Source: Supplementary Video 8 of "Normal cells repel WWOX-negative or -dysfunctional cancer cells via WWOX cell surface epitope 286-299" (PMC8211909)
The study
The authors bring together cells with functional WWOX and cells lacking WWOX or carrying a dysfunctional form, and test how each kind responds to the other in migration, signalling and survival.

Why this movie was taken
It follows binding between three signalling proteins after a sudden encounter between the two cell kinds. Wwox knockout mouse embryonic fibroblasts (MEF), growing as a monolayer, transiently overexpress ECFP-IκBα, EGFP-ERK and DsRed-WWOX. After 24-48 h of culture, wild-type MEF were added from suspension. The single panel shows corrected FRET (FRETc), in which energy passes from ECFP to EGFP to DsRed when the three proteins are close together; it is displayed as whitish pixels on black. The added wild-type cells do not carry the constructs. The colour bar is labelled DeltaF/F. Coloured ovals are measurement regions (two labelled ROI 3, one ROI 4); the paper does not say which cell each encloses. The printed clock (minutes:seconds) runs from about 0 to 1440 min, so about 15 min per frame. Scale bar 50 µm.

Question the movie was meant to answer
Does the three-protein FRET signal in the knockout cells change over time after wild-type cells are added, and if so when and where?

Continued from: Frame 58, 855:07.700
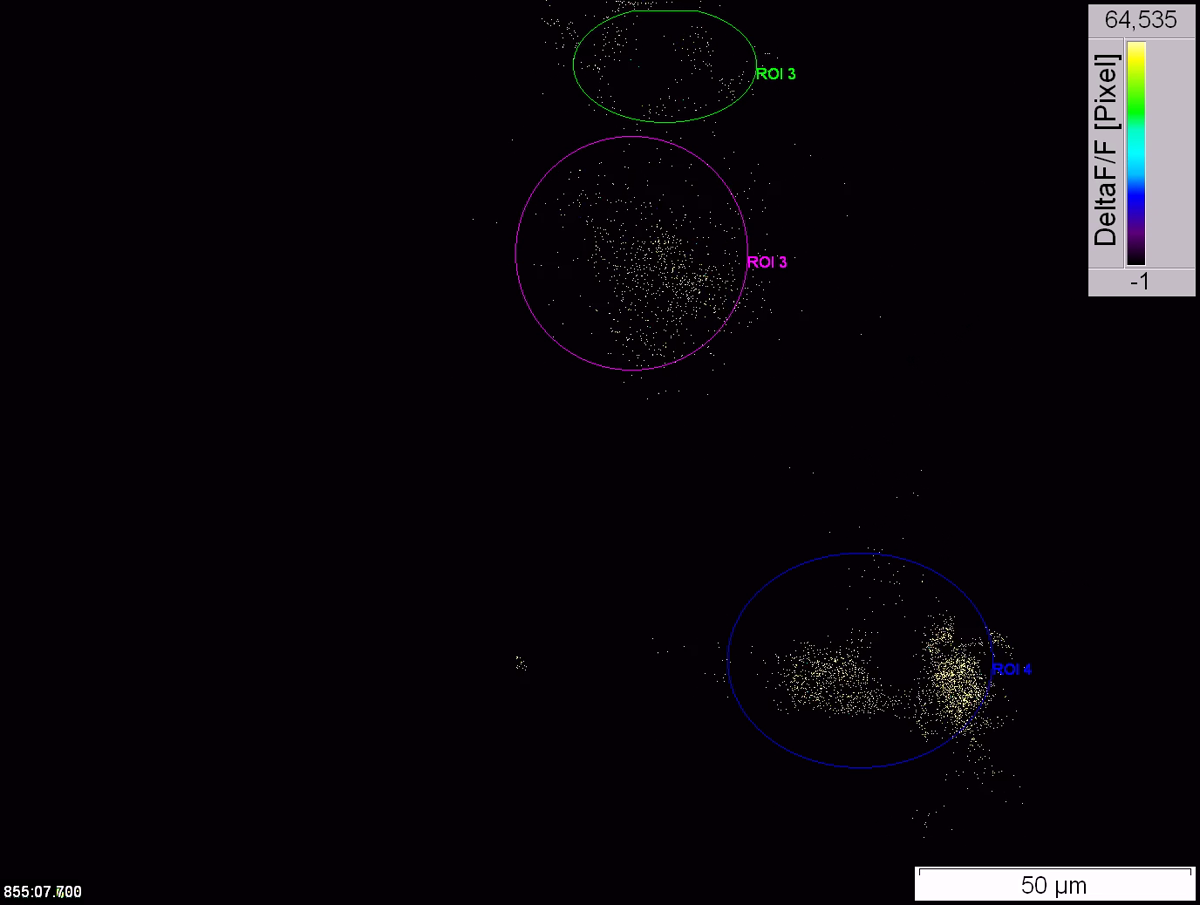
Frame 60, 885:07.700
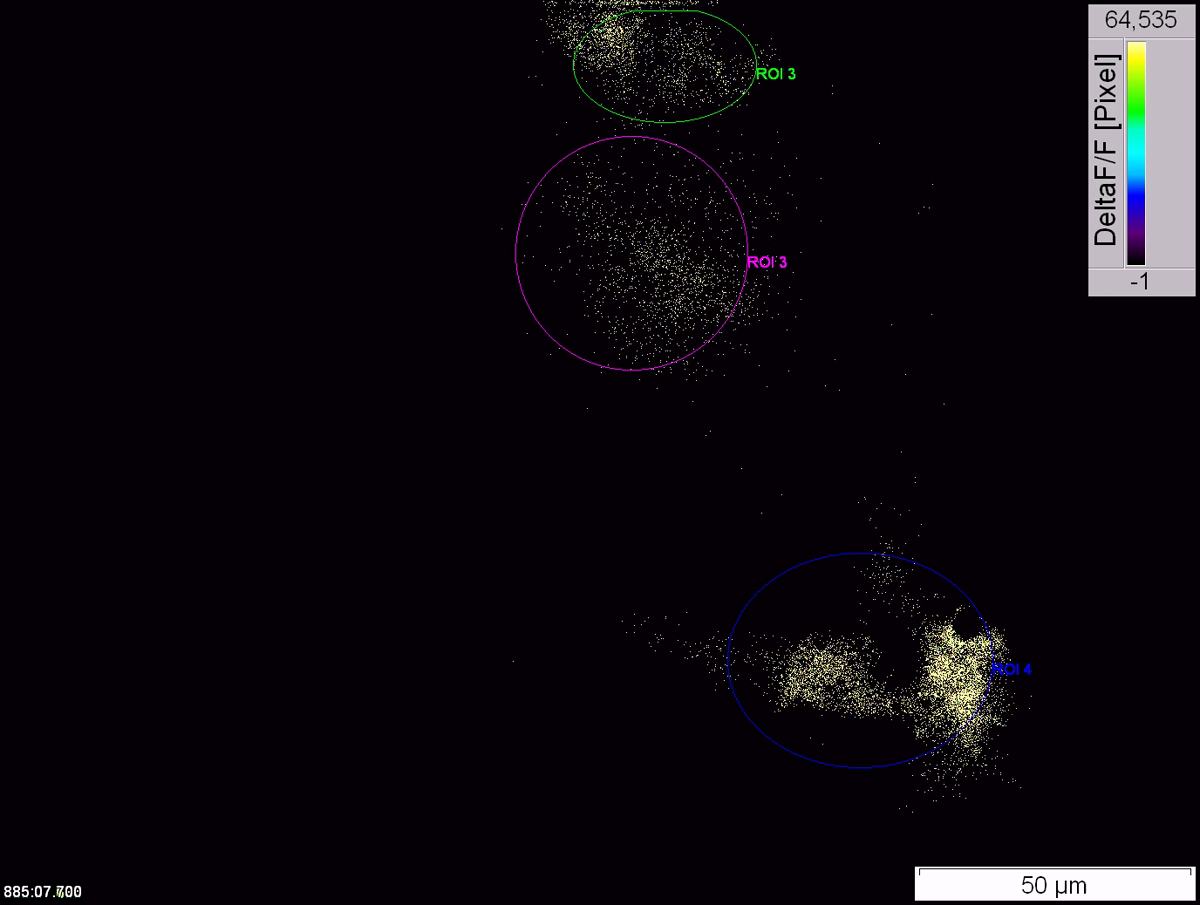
The IκBα-ERK-WWOX complexes were still largely in place during the shared dip. FRETc recovers partly by 870 minutes and fully in ROI 4 by 885, in the same cells, which fits restored detection better than complexes coming apart and rebuilding everywhere. The patch at the border of the smaller ROI 3 returns where it was, so the mass of cells there stayed, and signal now also fills much of the ROI.

Recovery differs between cells. Both ROI 4 cells become dense again, while the spread cell in the larger ROI 3 stays diffuse without its compact zone, so its proteins probably remain more dispersed or less associated.

In ROI 4, the gap narrows to about 6 µm around the refractile particle seen in transmitted light (Video 9), so its widening was mostly lost marginal signal. New signal also appears below the right-hand cell, where the third, rounded cell meets it; complexes in a bleb or contact zone, or in the third cell itself, could produce it. Sparse signal beyond the left-hand cell lies toward a separate, granular neighbour outside ROI 4.

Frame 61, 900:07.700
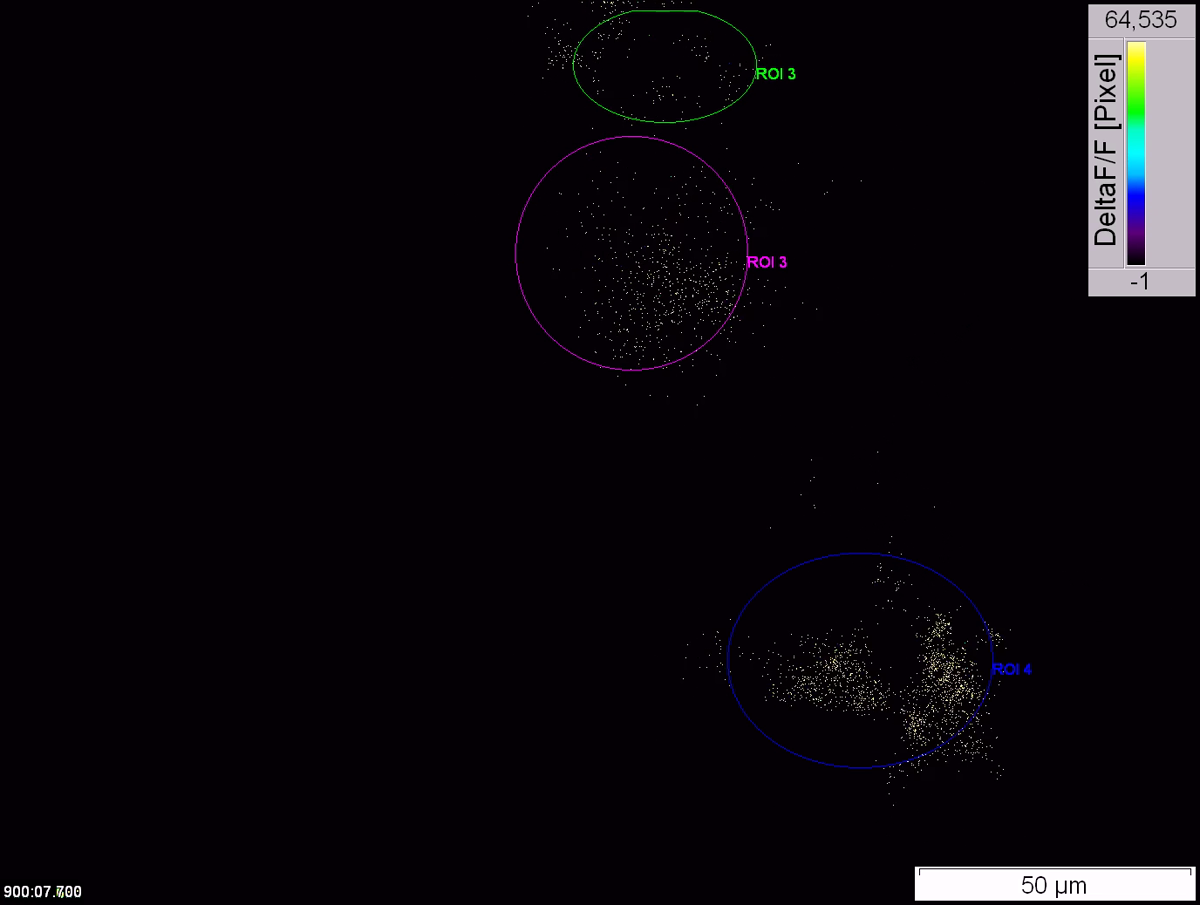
The IκBα-ERK-WWOX complexes probably remain assembled, although FRETc falls again in every construct-bearing cell within 15 minutes. In other work, NF-κB and ERK activity can pulse, but separate cells seldom stay in step without a common stimulus. Transmitted light (Video 9) shows no loss of focus, so this repeat of the 855-minute dip favours detection. It also means that the strong 885-minute signal should not be read as a sustained rise.

The cells do not lose signal equally. The patch at the border of the smaller ROI 3 nearly disappears and both ROI 4 cells lose about two-thirds or more, yet the diffuse larger ROI 3 keeps over 40% of its signal. Simple dimming should erase the weakest cell first, so rounded and flat cells may respond differently to a detection change, or some proximity may really have fallen.

The gap at the edge of the right-hand ROI 4 cell opens outward again, leaving a small cluster on the other side of the refractile particle, where transmitted light shows a further granular lobe of the same cell. Signal toward the left-hand granular neighbour is also lost to detection.

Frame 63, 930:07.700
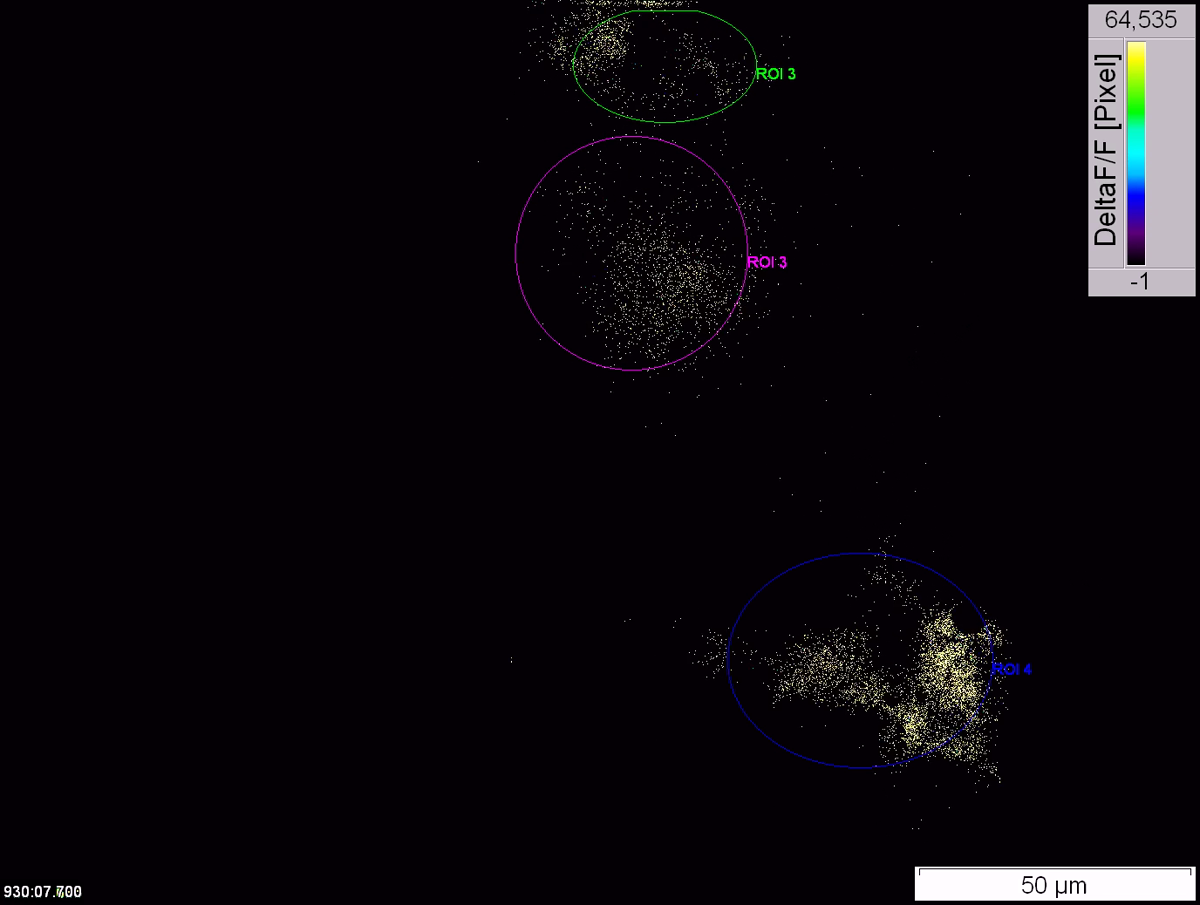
The IκBα-ERK-WWOX complexes again prove to have outlasted the dip: FRETc returns in the same cells, so the 900-minute loss was probably detection rather than dissociation. Both ROI 4 cells recover most of their signal by 915 minutes and then hold, while the clump at the smaller ROI 3 and the spread cell in the larger ROI 3 gain a little more to 930. I would not call so small a difference cell-specific signalling.

The clearest local change is at the base of the right-hand ROI 4 cell. Signal in the strip joining the two cells more than doubles over its 885-minute level, and signal spreads along the junction with the third, rounded cell below. Transmitted light (Video 9) shows that cell pressed against the right-hand one, so complexes now lie close to a three-way contact, although compressed, thicker cytoplasm could look the same.

The dark space between the ROI 4 cells is the thin, signal-poor cytoplasm of the fan-shaped flat cell above, and the sparse arc reaching the upper border lies in its body. In the smaller ROI 3, signal surrounds an empty middle because the oval cuts across a clump of cells. The small notch with its particle persists.

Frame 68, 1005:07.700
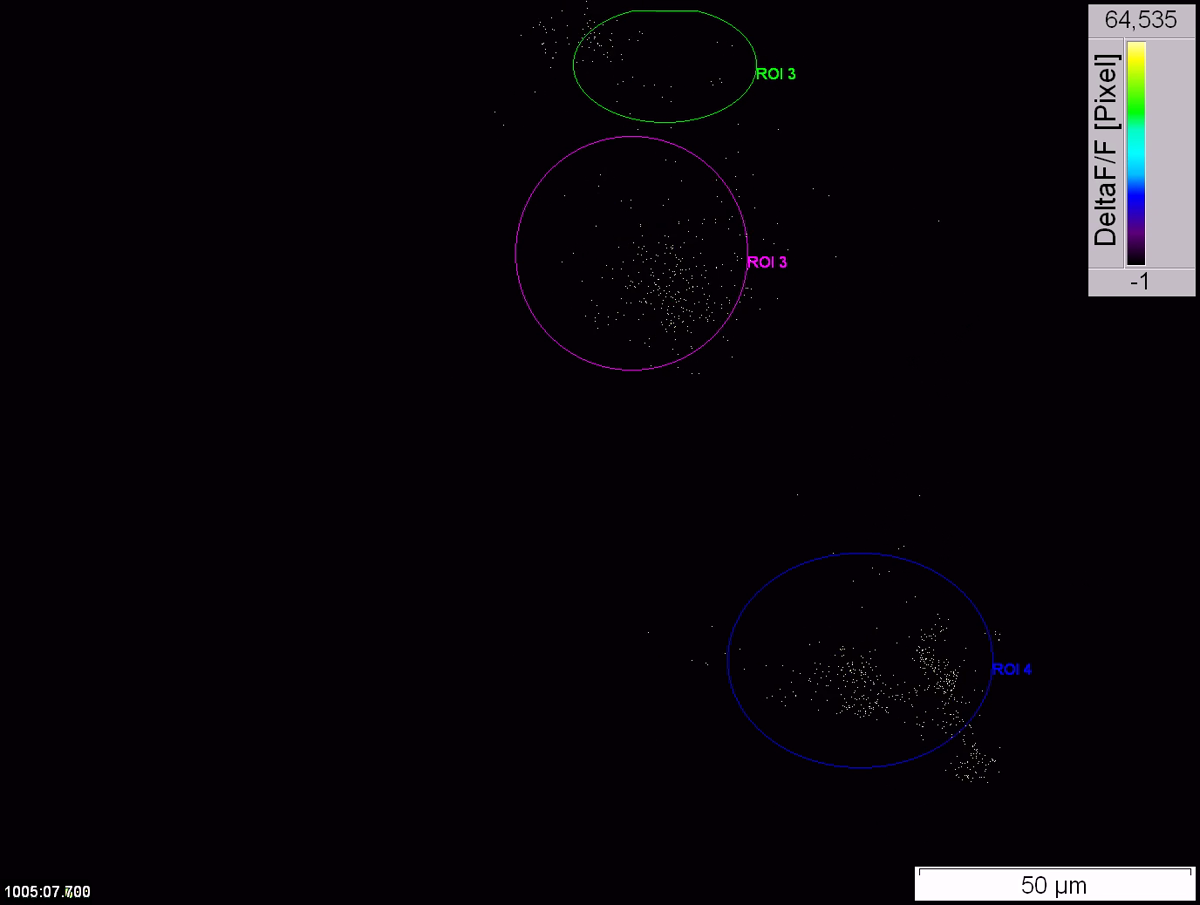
The IκBα-ERK-WWOX complexes reach another strong state at 990 minutes, then appear to collapse by 1005, but I would not yet read this as dissociation. FRETc drops by about 90% within one 15-minute step in every construct-bearing cell, and sparse remnants still mark both ROI 4 cells and the centre of the larger ROI 3. Transmitted light (Video 9) shows the cells in place and equally sharp, so detection is the likeliest cause. A stimulus reaching all cells at once is possible, and a fall that lasts would favour it.

Beneath the flicker, the cells are rearranging. The dense patch at the smaller ROI 3 lies mainly outside the oval at 990 minutes, so the ROI under-reports the cells there. In ROI 4, the left-hand cell's domain has moved about 2-3 µm toward the right-hand one since 840 minutes, and the strip joining them stays dense through 990, consistent with retraction into closer contact. Signal along the junction with the third, rounded cell below also persists. The notch is sharp again at 990 minutes because it follows the refractile particle on the right-hand cell.

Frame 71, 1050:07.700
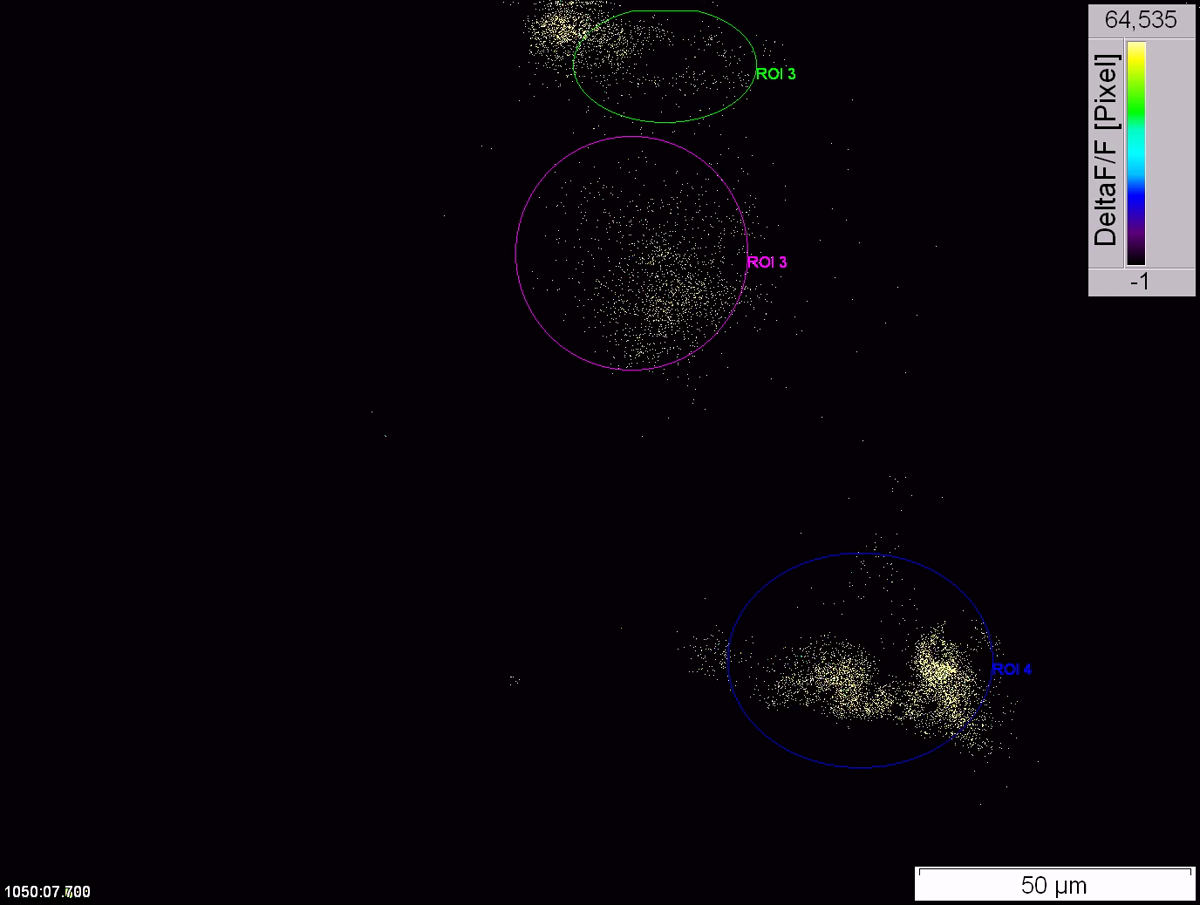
The IκBα-ERK-WWOX complexes probably survived this dip too: FRETc returns to every construct-bearing cell in its former place by 1035 minutes, so the lasting fall that would have favoured a common stimulus did not occur.

Recovery continues between 1035 and 1050 minutes in all of them, by about a quarter in the larger ROI 3 and the left-hand ROI 4 cell and by over 40% in the right-hand ROI 4 cell, which becomes denser and more compact. A shared gain in detection with a modest local excess fits this best; more complex assembly or thicker cytoplasm could supply the excess, but one 15-minute step is not a sustained response. The patch beside the smaller ROI 3 also gains and remains mostly outside its oval, so the ROI under-reports those cells.

The small cluster beyond the left-hand cell lies over a separate, granular and sharp-edged neighbour in transmitted light (Video 9), and the sparse signal past the upper border of ROI 4 lies in the fan-shaped flat cell. Neither is a process newly sent out by the ROI 4 cells; both are probably just detectable again.

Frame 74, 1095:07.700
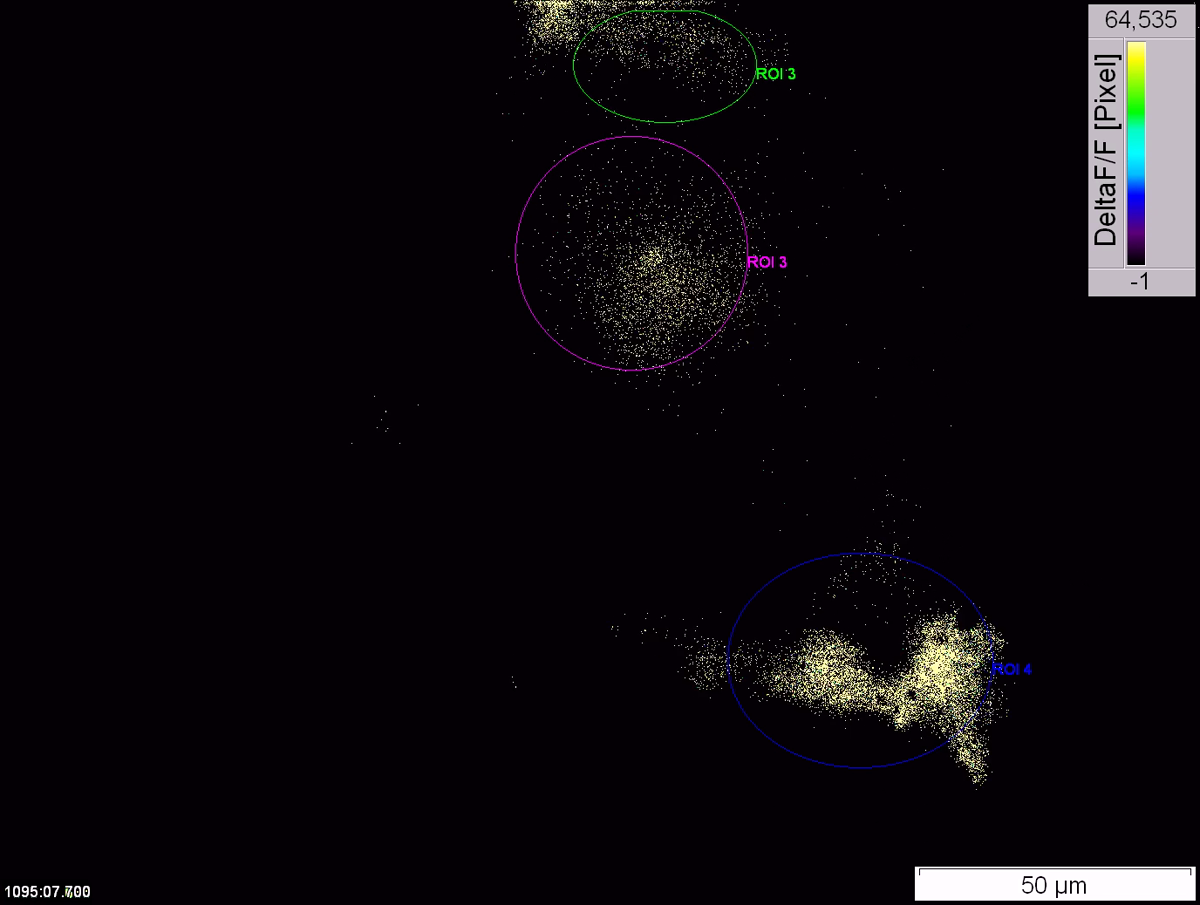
The IκBα-ERK-WWOX complexes probably stayed assembled through another shared dip, at 1065 and 1080 minutes, because FRETc returns by 1095 in broadly the same cells. During that dip the left-hand ROI 4 cell keeps more than twice the signal of the right-hand one, so the right-hand cell's sharp gain at 1050 was not sustained.

The recovery overshoots 1050 most clearly in ROI 4, where both cells double and their joining strip becomes dense and continuous. Some gain is probably optical, since the larger ROI 3 brightens too, but its smaller rise leaves room for local complex assembly or thicker cytoplasm. That spread cell also regains a small compact zone near its centre, which must persist before it counts.

The tapered band of signal that crosses the lower border of ROI 4 is not a free process. Transmitted light (Video 9) places it along the rim of the third, rounded cell, just below the right-hand one, so it may mark complexes in that cell or material from its neighbour lying on it. The right-hand cell's refractile particle remains, so its notch is narrowed by surrounding signal rather than lost. The patch at the smaller ROI 3 lies nearer the field edge, emptying the oval's lower half.

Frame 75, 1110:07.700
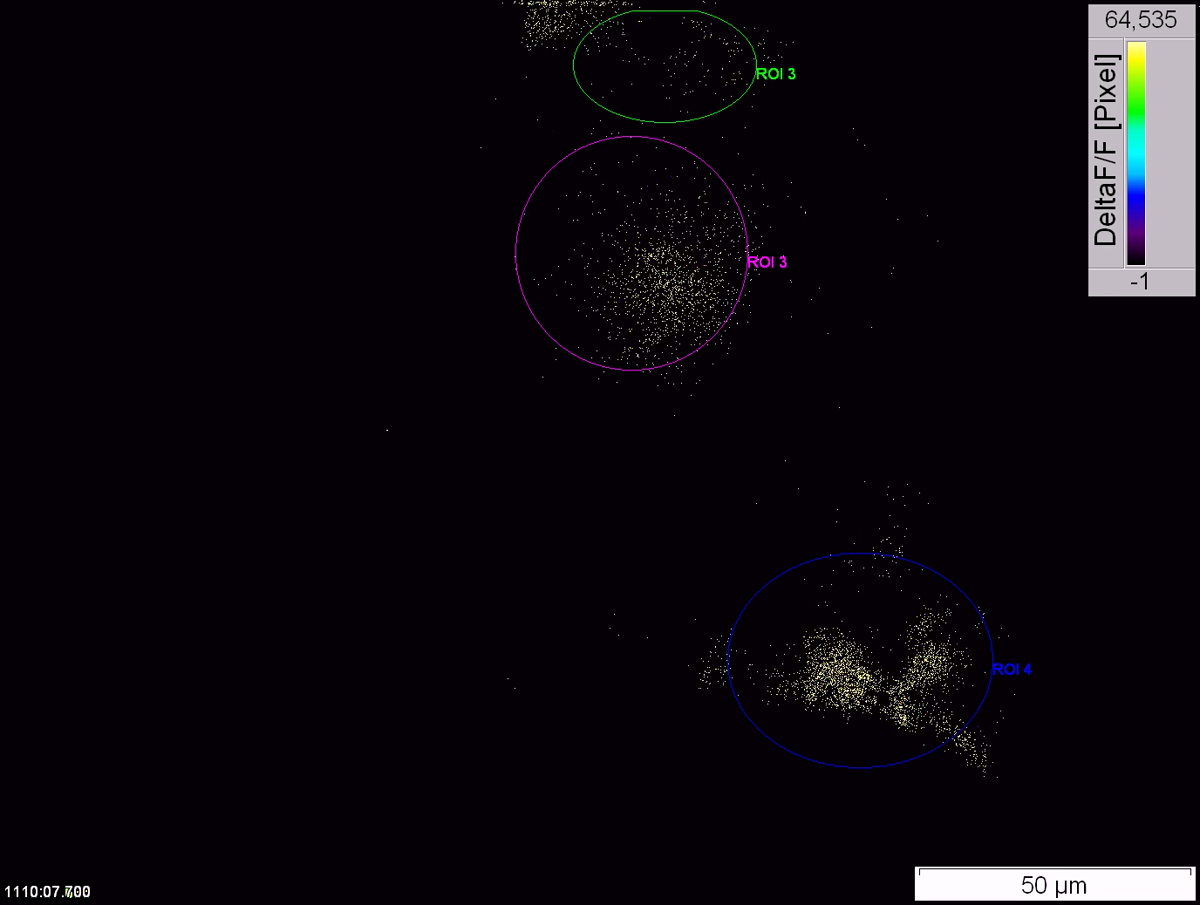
The IκBα-ERK-WWOX complexes probably remain assembled through yet another shared dip: within 15 minutes FRETc falls in every construct-bearing cell, while each domain stays recognisable. Transmitted light (Video 9) keeps its sharpness, so detection still explains this better than defocus or simultaneous dissociation, and the 1095-minute peak was not a sustained response.

The loss is uneven. The right-hand ROI 4 cell loses about four-fifths of its signal and keeps only a sparse inner ridge, whereas the left-hand cell and the larger ROI 3 each lose about half, so the left-hand cell is now clearly denser. The right-hand cell also fell most steeply at 1065 minutes. It is the rounded, blebbed one, so a detection change may affect it more, but a real local fall in proximity is possible.

The band on the rim of the third, rounded cell remains in thinner form, so that signal is a lasting feature. In the larger ROI 3, the small compact zone has already dispersed and the domain has thinned on one side, so that gain does not count. The cells beside the smaller ROI 3 stay mainly at the field edge.

